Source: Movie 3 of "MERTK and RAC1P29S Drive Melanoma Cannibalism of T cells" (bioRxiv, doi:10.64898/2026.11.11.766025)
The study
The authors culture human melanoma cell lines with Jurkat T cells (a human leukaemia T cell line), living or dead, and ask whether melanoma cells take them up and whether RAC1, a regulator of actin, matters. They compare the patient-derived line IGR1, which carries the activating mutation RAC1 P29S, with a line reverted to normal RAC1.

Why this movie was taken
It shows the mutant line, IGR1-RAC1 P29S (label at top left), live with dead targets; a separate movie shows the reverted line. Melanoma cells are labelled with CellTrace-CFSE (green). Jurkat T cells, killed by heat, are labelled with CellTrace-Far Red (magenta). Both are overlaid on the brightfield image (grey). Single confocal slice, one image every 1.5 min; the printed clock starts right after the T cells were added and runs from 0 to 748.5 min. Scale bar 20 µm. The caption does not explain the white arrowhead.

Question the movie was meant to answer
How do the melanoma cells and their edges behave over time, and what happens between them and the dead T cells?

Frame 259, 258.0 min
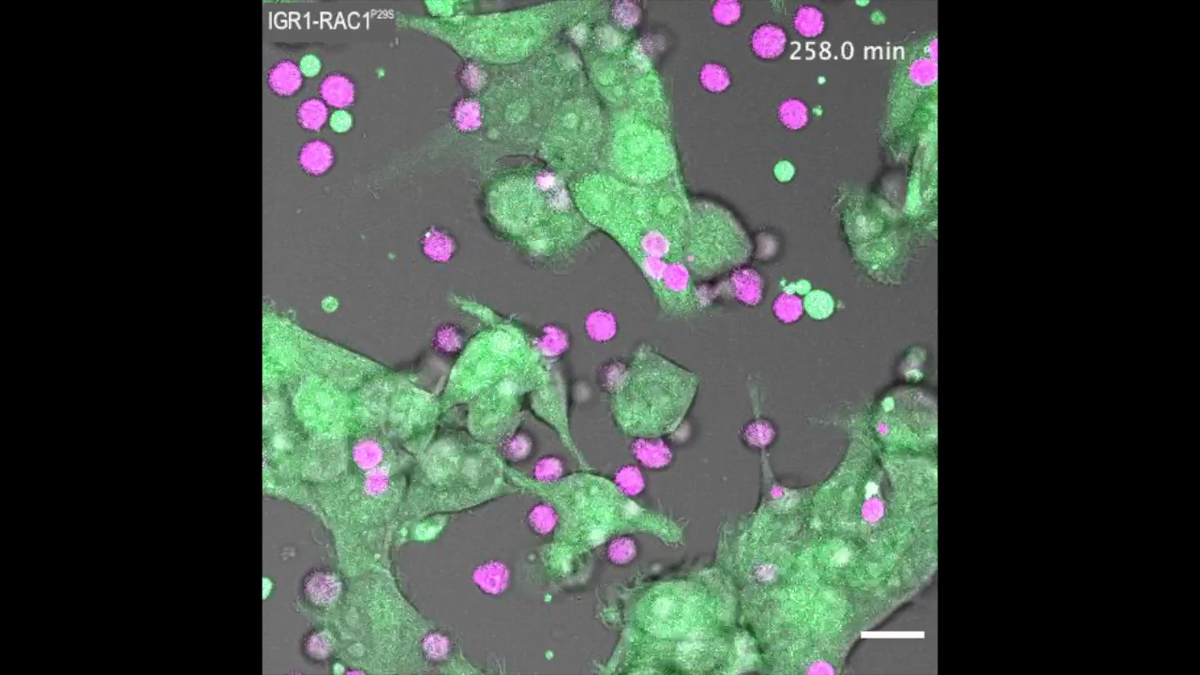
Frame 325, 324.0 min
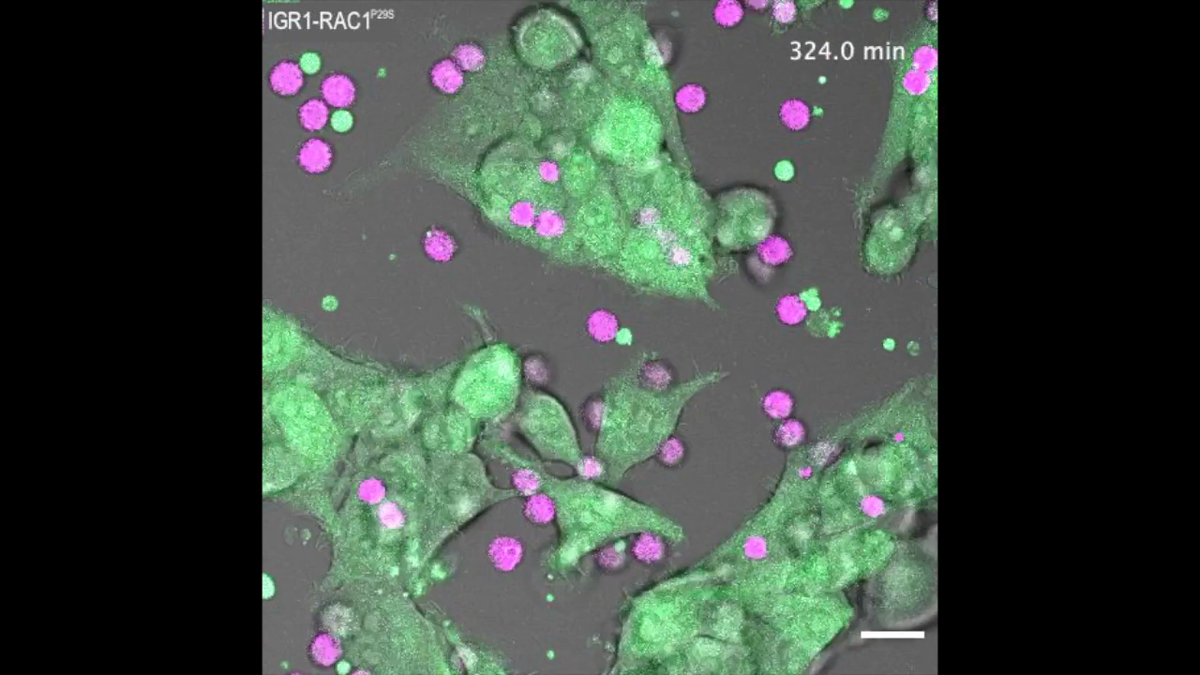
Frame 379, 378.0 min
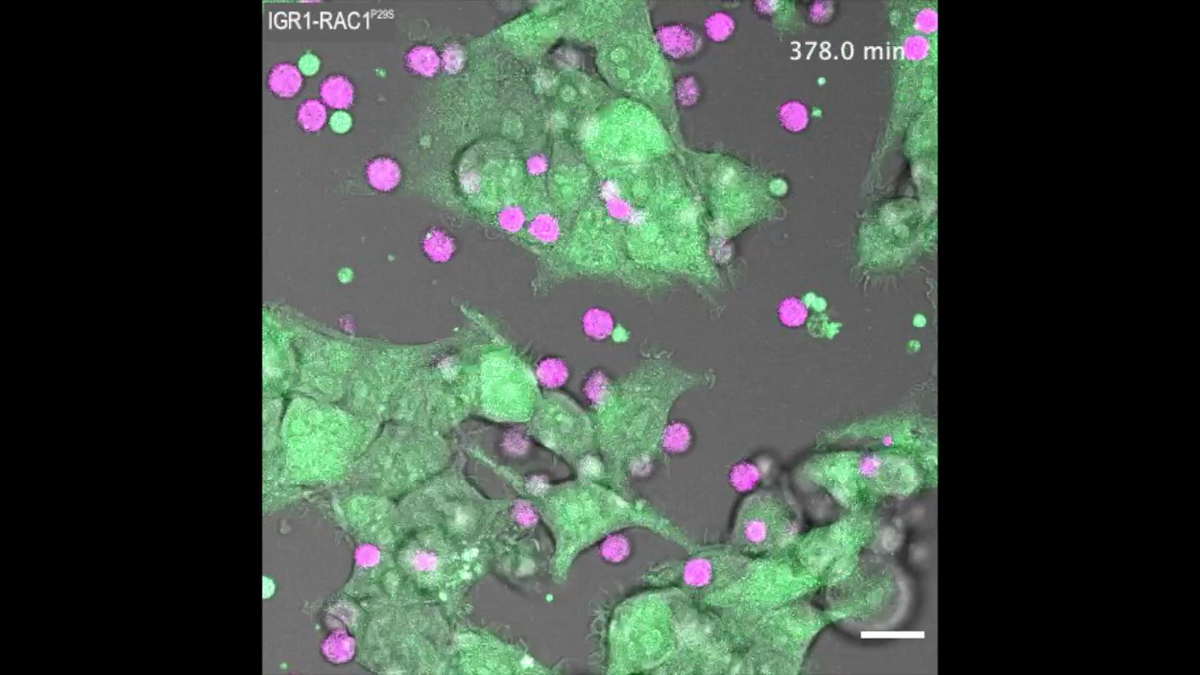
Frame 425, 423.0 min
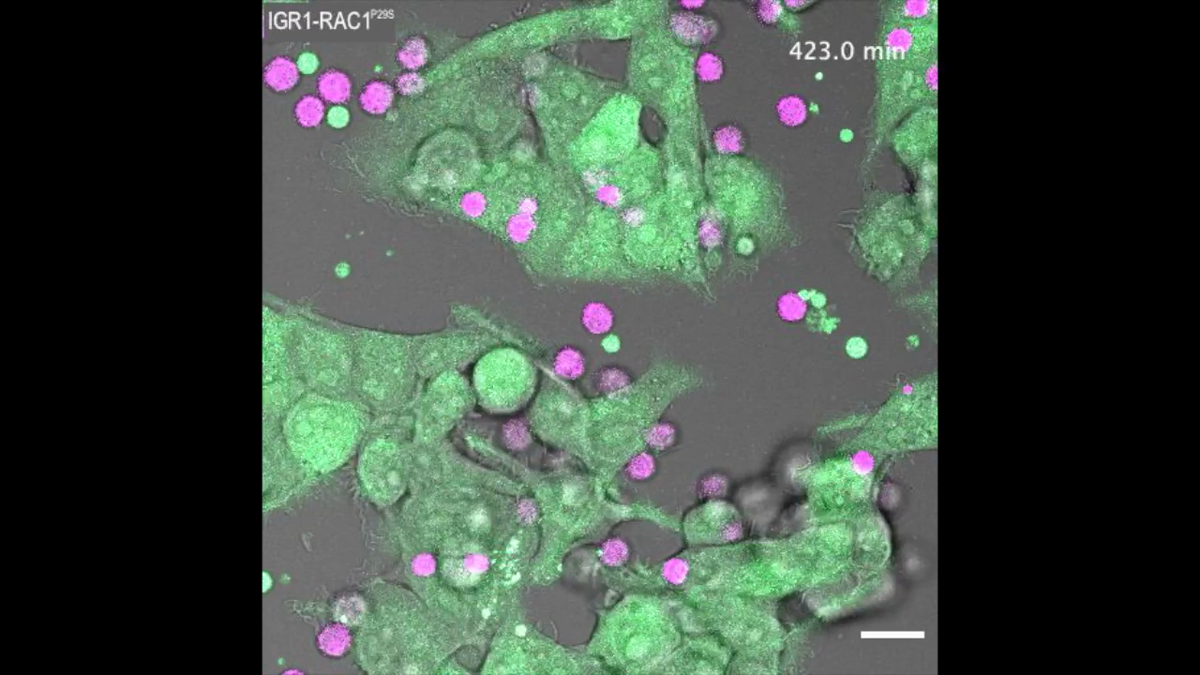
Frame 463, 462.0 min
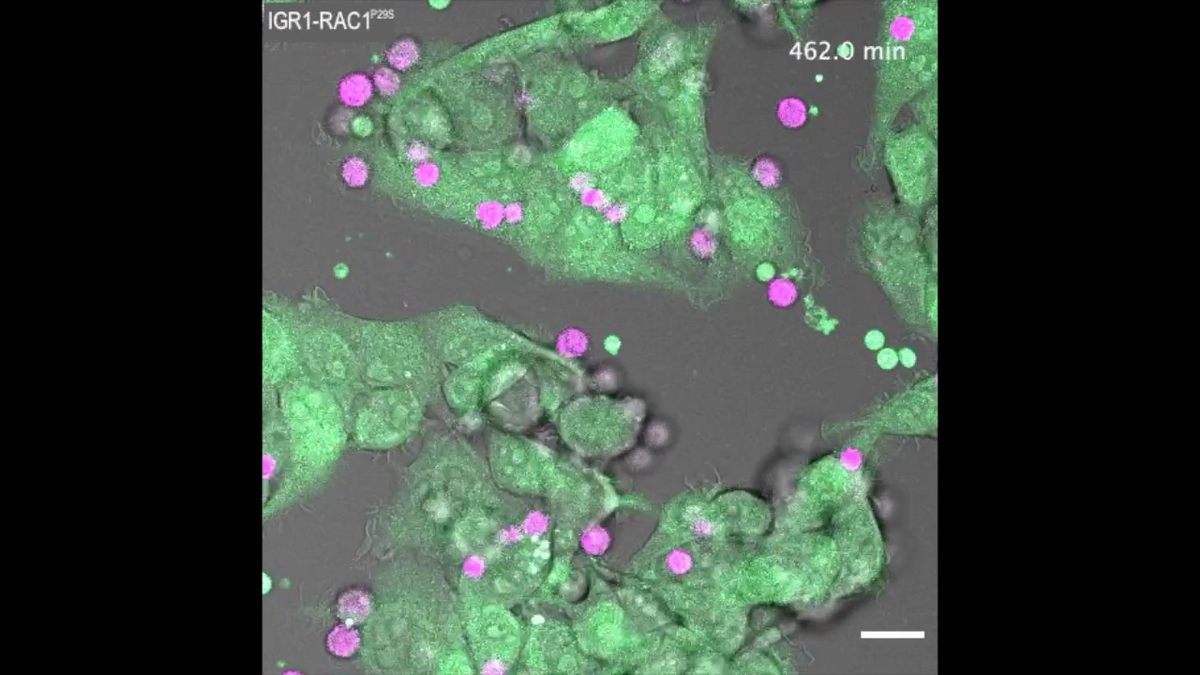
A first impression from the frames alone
Melanoma-derived vesiculated bodies may be engulfed and dispersed into granules, while T-cell corpses stay whole. Seen: at about 276-300 min a compact, vesiculated, strongly CFSE-positive body sits at the host margin. By about 320-342 min a spray of CFSE-bright granules lies within the host outline beside it. A second granular CFSE-bright ball appears in the gap at about 363 min and is a grey ghost by 378-385 min. By 407-428 min a bright patch, then a string of granules, lies in the host. Over the same hours the neighbouring Far Red bodies stay round and bright. Inference: the melanoma cells may engulf and break up dying melanoma material, and may break it up faster than heat-killed T cells, whose heat-coagulated protein could resist degradation. The earlier notes treat the granules only as landmarks. The two episodes are linked by place and timing, not by continuous tracking.

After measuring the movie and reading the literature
Mutant melanoma cell nibbles up melanoma debris
In one event, a RAC1-mutant melanoma cell appears to take in a lump of brightly labelled melanoma debris piece by piece over about 75 minutes, leaving a cluster of bright granules beside two T-cell corpses that stay compact; whether the granules are truly inside, and whether melanoma material is digested faster, was not tested.

The first reader saw a bright green body at the edge of a melanoma group and, later, bright green granules within it, and linked two such episodes by place and time. One of the two holds.

Irregular CFSE-bright material sits at the margin from about 165 min and forms a compact body by 219-237 min. At 271-281 min a lobe appears on the host side and separates while the main body stays outside. Larger contacts follow near 303-307 and 341-347 min, and by 355-363 min the marginal body is gone. Gap-facing bright area falls from roughly 400-770 px to 20 px while host-surrounded area rises from about 30 to 660-882 px, and from about two objects to eight. The granules stay beside the same Far Red corpses for more than 100 min. Three things weaken this. A few bright spots preceded contact, the final area exceeds the body's starting area, and merging makes the later step times approximate.

The second episode fails. That ball lies beside granules already present, passes nothing visible to their host, and flattens into or against the other neighbour by 417-421 min.

Uptake is the likeliest reading, but enclosure is untested: this is one confocal plane, and debris trapped between overlapping cells remains possible. The pieces are small as they cross, so break-up accompanies uptake rather than following it. The two neighbouring T-cell corpses stay compact, though their segmented areas fall, by focus or shrinkage, and another Far Red cluster becomes patchy. Cell type, size, shape and manner of death all differ, so relative digestion is not addressed.

It was not seen again in four other movies. In the revertant, one tethered debris cluster persists for 450 min; another shrinks against a cell and cannot be scored. In the mutant with live T cells, a similar ball lands on a cell without yielding granules, which counts against a general claim. Free green debris falls here and rises in the matching revertant movie, but falls in the other revertant movie too, so a RAC1 effect is untested.

The paper reports nibbling of live T cells and uptake of apoptotic debris and cites melanoma cells eating apoptotic bodies. In what I read, melanoma debris is not named as cargo, although Fig S1C shows this body unmarked. Fig 1, Fig S3 and the supplementary PDF stayed unopened at the call limit. Uptake of dead cells of the same type is known in ordinary tissue cells. This is a modest single new case of a known behaviour. A z-stack, differently dyed melanoma debris and a pH-sensitive label would settle it.

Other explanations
(1) Debris wedged between or under overlapping melanoma cells: about 20%. For: the site is near a cell junction, there is no z-stack, and adhesion without visible uptake is seen in Movies 4 and 6. Against: granules keep their place beside the same corpses as the cells move.
(2) The host's own bright vesicles or a retracting bright lobe: about 7%. For: a few bright spots precede contact and the final area exceeds the body's. Against: the granules appear next to the body, just after contact.
(3) Focus drift alone: about 3%. For: focus changes the body's area. Against: opposite changes of marginal and host-side signal over three contacts.
(4) Faster break-up of melanoma cargo after uptake: untested, and confounded by cargo type, size, shape and manner of death.
(5) The second ball feeding the granules: not supported.

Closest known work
Nearest opened: the source preprint. Same cells, nibbling of Jurkat cells and uptake of debris; differs in cargo (T cell, not melanoma). Next, PMC7864402 (opened, passages): normal cell lines internalise same-type cells killed at 56 °C; same homotypic dead cargo, but whole necrotic cells, not debris taken in pieces. Left as new: one live example of melanoma debris taken piecemeal by a RAC1 P29S melanoma cell.
Openings only: PMC6695441 (non-professional phagocytosis long described in cancer cells); PMC6396166 (macrophages engulf apoptotic and heat- or peroxide-killed thymocytes equally; uptake, not break-up); PMC9813420 (late phagolysosomes break down tubulovesicularly; precedent for rival 4); PMC8325834 (leukocyte engulfment by cancer lines). Six searches returned no matching result, but they cover only titles and abstracts.

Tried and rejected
Two gap/host classifiers placed the marginal body inside the host; replaced after checking outlines. Counting bright spots inside all cells did not separate conditions, because it mixes out-of-focus T cells and bright nucleoli. A field-wide Far Red size comparison stopped on a missing frame number and is not used. A smooth free CFSE sphere drawn onto a P29S cell at 453-473 goes out of focus and cannot be scored. The mutant-versus-revertant debris-clearance idea is not established.

